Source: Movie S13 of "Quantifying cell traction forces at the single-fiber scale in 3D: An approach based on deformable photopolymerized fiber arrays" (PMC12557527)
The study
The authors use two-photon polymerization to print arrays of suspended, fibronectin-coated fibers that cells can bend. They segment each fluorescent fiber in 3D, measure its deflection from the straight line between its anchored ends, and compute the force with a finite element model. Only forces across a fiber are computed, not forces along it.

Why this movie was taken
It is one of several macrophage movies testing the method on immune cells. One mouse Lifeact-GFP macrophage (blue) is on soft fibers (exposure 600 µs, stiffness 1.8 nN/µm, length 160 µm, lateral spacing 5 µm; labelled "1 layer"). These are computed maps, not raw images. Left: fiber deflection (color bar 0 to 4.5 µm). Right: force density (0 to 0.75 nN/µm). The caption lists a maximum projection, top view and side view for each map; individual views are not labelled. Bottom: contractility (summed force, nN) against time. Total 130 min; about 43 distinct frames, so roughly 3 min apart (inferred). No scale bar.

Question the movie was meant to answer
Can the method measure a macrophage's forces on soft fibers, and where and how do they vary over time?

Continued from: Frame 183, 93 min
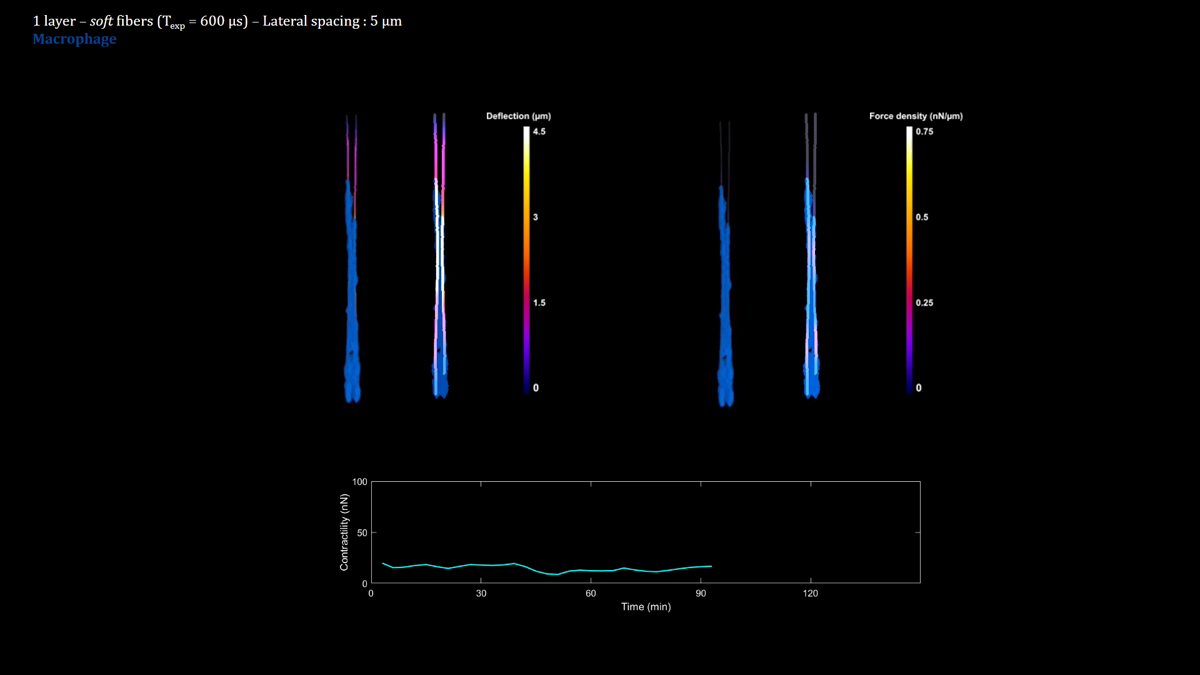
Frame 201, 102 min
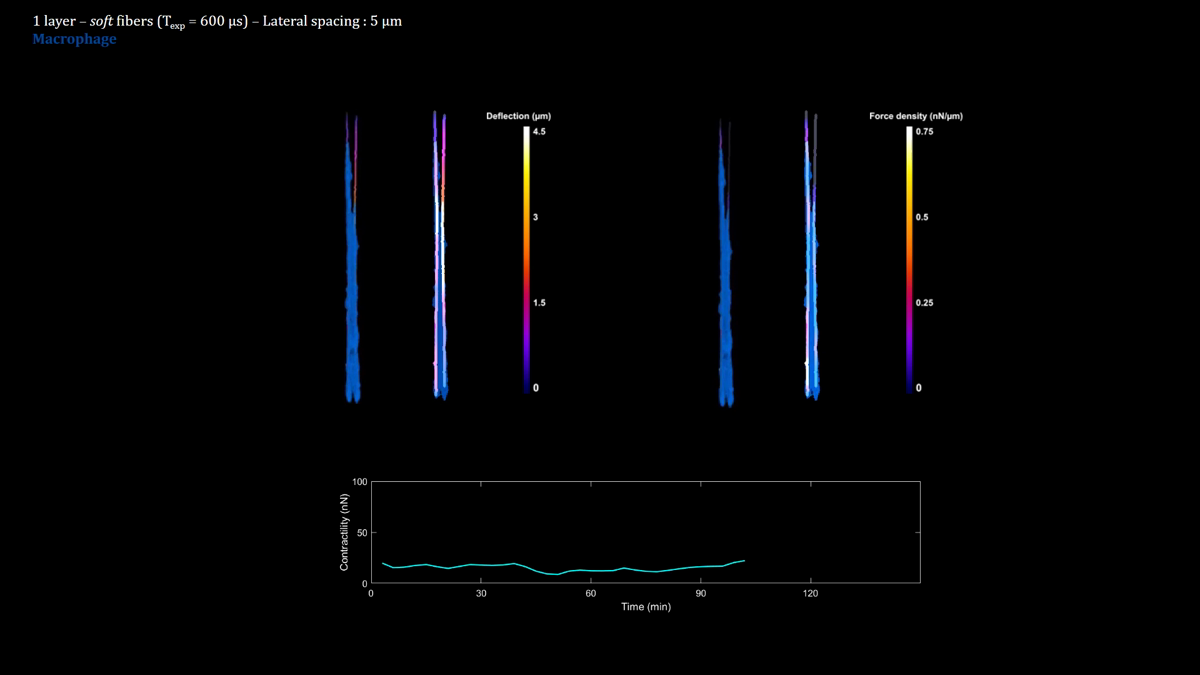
The macrophage pushes its new arm far along the neighbouring fiber, then stops while the measured force climbs. The tip moves out at 96 min, faster by 99 min, then stays put at 102 min as a narrow taper. The edge on the other fiber and the fork barely move, so the cell is now close to a mirror image of its starting shape.

Summed force stays near 17 nN at 96 min, then climbs to about 20 and 22 nN, the highest so far. Force density appears at the advancing tip at 99 min and remains around it at 102 min, when a stronger patch, near the top of the scale, forms on the same fiber by the fork. Contacts at opposite ends may therefore carry load together; new integrin adhesions resisting myosin tension would fit. The patch supplies a large share of that map's force, however. Close to an anchor a fiber is hard to bend, so even a small position error is read as a large force, and the two fibers are drawn no closer together than at 93 min.

The bare stretch ahead of the arm is bent less than at 93 min, probably because fiber near its anchor is harder to deflect, although an opposing pull is possible.

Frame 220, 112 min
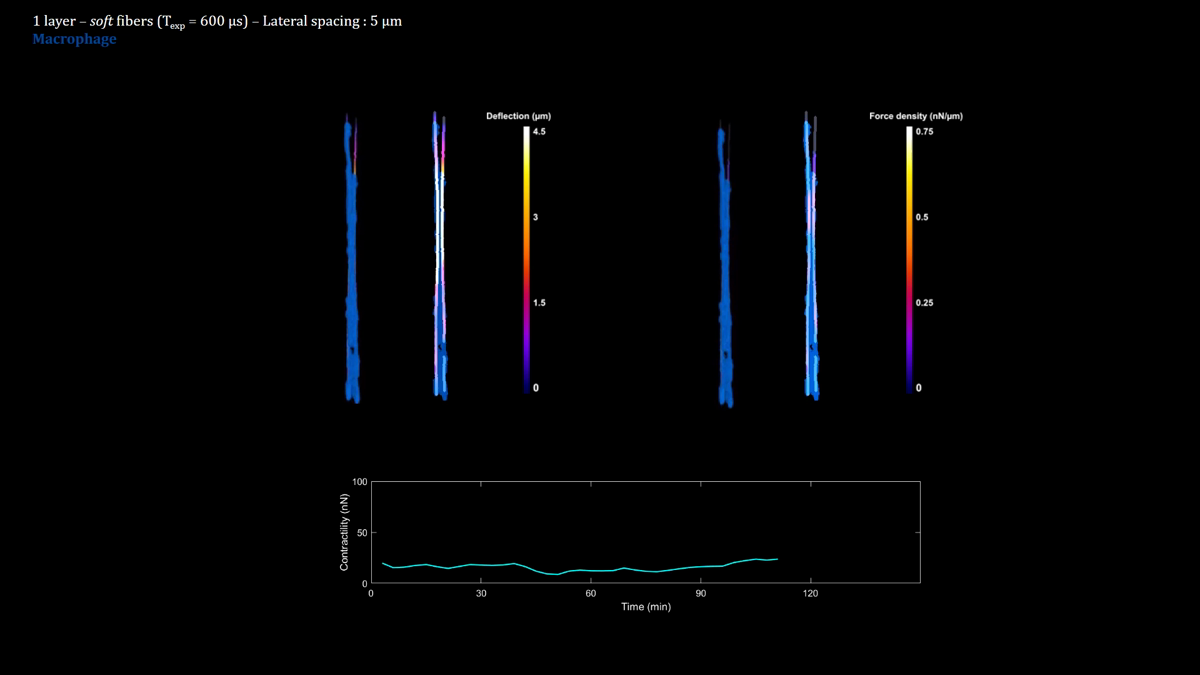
The macrophage spreads further at its re-extending end and holds its strongest sideways pull so far, about 23-24 nN from 105 to 111 min on the plot's clock. The arm's pause at 102 min was brief: its tip advances again by 107 min, nearly reaches the end of the mapped fiber by 112 min, and broadens from a taper to a blunt end. The edge on the other fiber lags, then surges forward between 109 and 112 min. Actin polymerization with fresh integrin contacts would fit; the fork still holds, so this remains spreading, not migration.

The total stays nearly level while the load moves. By 107 min the strong patch near the fork has switched fibers, and that fiber bends more beyond the lagging edge, then relaxes by 109 min. By 112 min force density is raised on both fibers behind the advancing edges, consistent with myosin tension on maturing contacts. Gaps in the mapped fiber near the fork from 109 min make the local fading there uncertain. A hole reopens in the body without loss of force.

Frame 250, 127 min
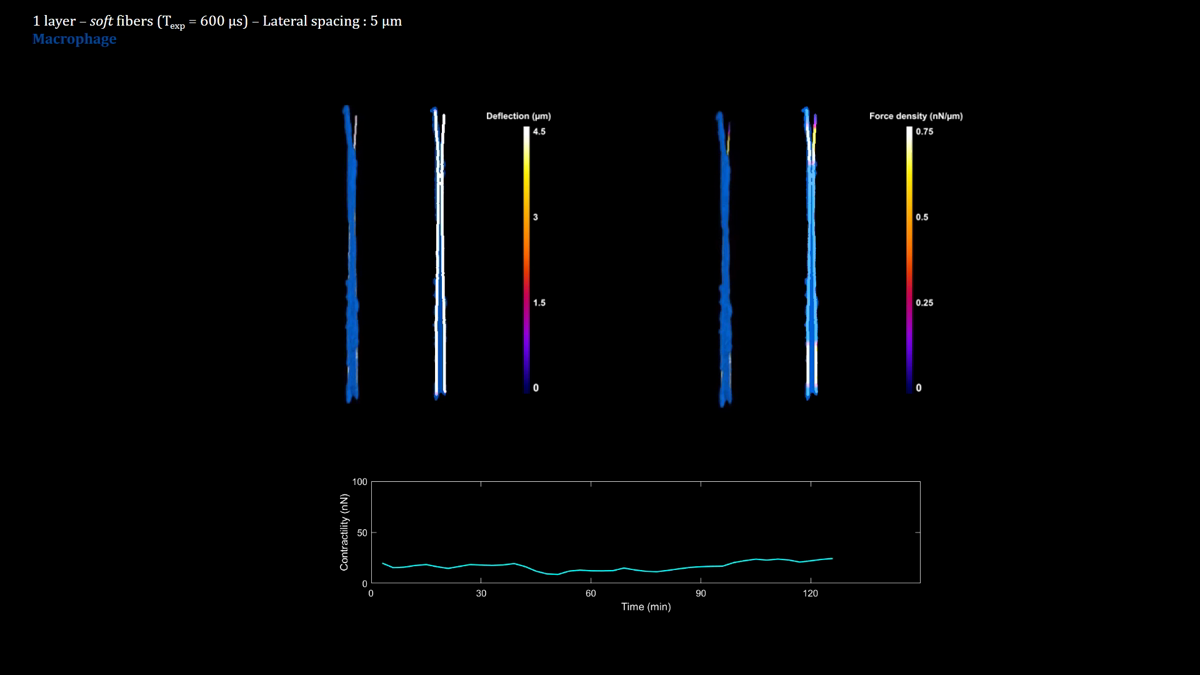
The macrophage spreads until its long arm reaches the anchored end of its fiber, while keeping most of its sideways pull. Summed force dips from about 23-24 to 21 nN at 117 min on the plot's clock, then recovers to 24-25 nN by 126 min. The fibers are drawn to about 2.7 µm apart under the cell, as tightly as at any time, which supports this strong pull. The lagging edge on the other fiber advances until about 122 min, then stalls, so the cell nearly spans both fibers. A small side flap, probably an actin-rich ruffle, briefly reaches from the arm toward the bare fiber at 122 min, and the body hole mostly closes.

The load keeps moving: force density rises just beyond the lagging edge at 119 min, then near the fork and along the arm by 124 min. Myosin tension shifting among integrin contacts would fit.

At 127 min both maps jump: deflection saturates everywhere, even near the anchors, and force density saturates at both ends. The fibers are no closer together than one map earlier, and the saturated ends alone would sum to about twice the plotted total, which barely rises. This is therefore almost certainly a fiber-fitting or reference error, not a surge in contraction.

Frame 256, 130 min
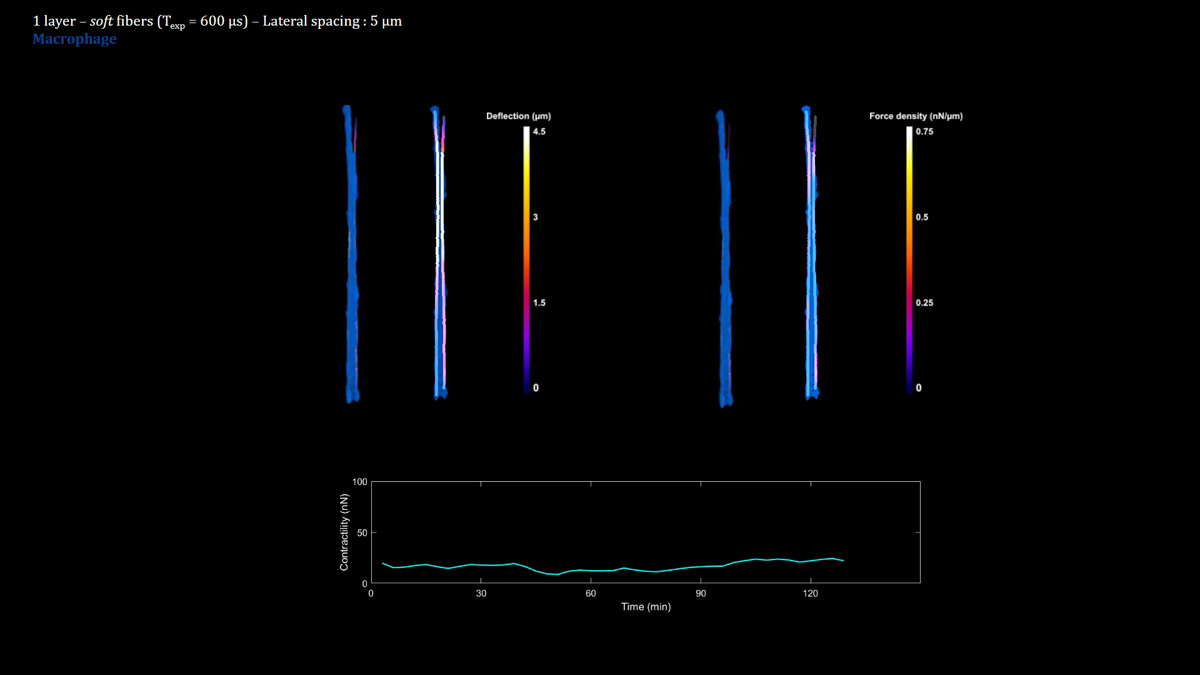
The macrophage stays stretched across nearly the whole of both fibers and eases its sideways pull only slightly, from about 24-25 to 22 nN on the plot's clock. Deflection again falls off toward the anchors, force density near the bare fiber's anchor returns to near zero and the fibers keep the same spacing, so the saturation at 127 min was a fitting or reference error.

Both ends hold their positions, while the long arm's tip broadens and the shorter fork arm spreads, probably through actin-rich cytoplasm filling the protrusions. The body evens out in width. Force density is raised on both fibers behind the lagging edge and on the old arm's fiber near the fork, consistent with integrin contacts at both ends resisting myosin tension.

Over the movie, the cell retracts from one end, shifts its thick body tens of micrometres toward the fork, then re-extends the way it came, with measured force ranging from about 9 to 25 nN. Its fork stays at the fibers' anchored ends almost throughout, so the run looks like a movement that met the end of its track and turned back, although remodelling in place is also possible. Pull along the fibers remains unmeasured.

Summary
The macrophage grips two soft fibers through contacts, presumably integrin-fibronectin, and bends them, most likely by myosin tension on its actin network. Neither integrins nor myosin are imaged here. The cell starts stretched over almost the full 160 µm, with a fork at one end, which soon reaches the anchors, and a single arm at the other. Until about 36 min its plotted pull stays at roughly 15-20 nN while it remodels its body. It also draws the fibers from 5 to about 3 µm apart. From 37 min the arm thins and retracts, the thick body slides tens of micrometres toward the fork, and force falls to about 9 nN by 51 min as the fibers spring back apart. Pull then recovers to 12-13 nN while the cell still shortens, to about 75 µm.

From about 71 min the cell pushes out again, now mainly along the neighbouring fiber. By 102 min it is nearly a mirror image of its starting shape and plots about 22 nN. It ends at 130 min spanning almost both fibers, at about 22 nN after a peak near 25 nN, with the fibers again pinched to under 3 µm. The fork stays at the anchors, where it has no suspended fiber to advance on, so its stillness cannot rule out attempted migration.

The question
The movie answers it largely for total force, partly for location. The method follows one macrophage's pull over two hours: about 18 nN at 36 min, 12 nN at 63 min and 22 nN at 102 and 129 min. The spacing between the fibers, which can be read without the force model, narrows and widens broadly in step with this curve. The plotted values behave like an average of about three successive maps, so changes faster than about 9 min are blunted.

Location is clearest beside bare fiber. At 62 min force concentrates on the remaining arm, whereas at 102 min it lies around the new tip and near the opposite fork, so loaded sites move. Strong patches close to the anchors are less certain. Bare fiber reads near zero force density even when deflected, but colour typically extends about 8-11 µm past the cell edge, so this limit may be partly built into the calculation.

Under the cell, deflection above about 2.6 µm cannot be read through the Lifeact overlay. The jump at 127 min is almost certainly a fitting or reference error, since the fibers do not move closer. No myosin inhibition, cell-free fiber or error range is shown, and pull along the fibers is missing.

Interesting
1. The macrophage re-extends from the end that had retracted, but its leading arm changes fibers. The vacated fiber may have lost favourable adhesion sites, or the choice may be random. The turn itself may follow from the fork meeting the anchors. I am confident of the switch, not of its cause. Longer fibers, with labelled paxillin, would test both.

2. Most of the bending is probably vertical. The fibers approach each other by only about 2 µm in total, although each is deflected by more than about 2.6 µm. I am fairly sure, because only the horizontal part can show in this view. A side view of each fiber would settle it.

3. The thick body seems to push the fibers apart. From about 46 to 80 min they bow out to 5.5-6 µm beside it, and the bow travels with it toward the fork, while the same fibers are drawn together near the other end. The nucleus and packed cytoplasm may act as a wedge, so the summed force may mix pushing with pulling. I am moderately sure. A nuclear label and signed force vectors would test this.

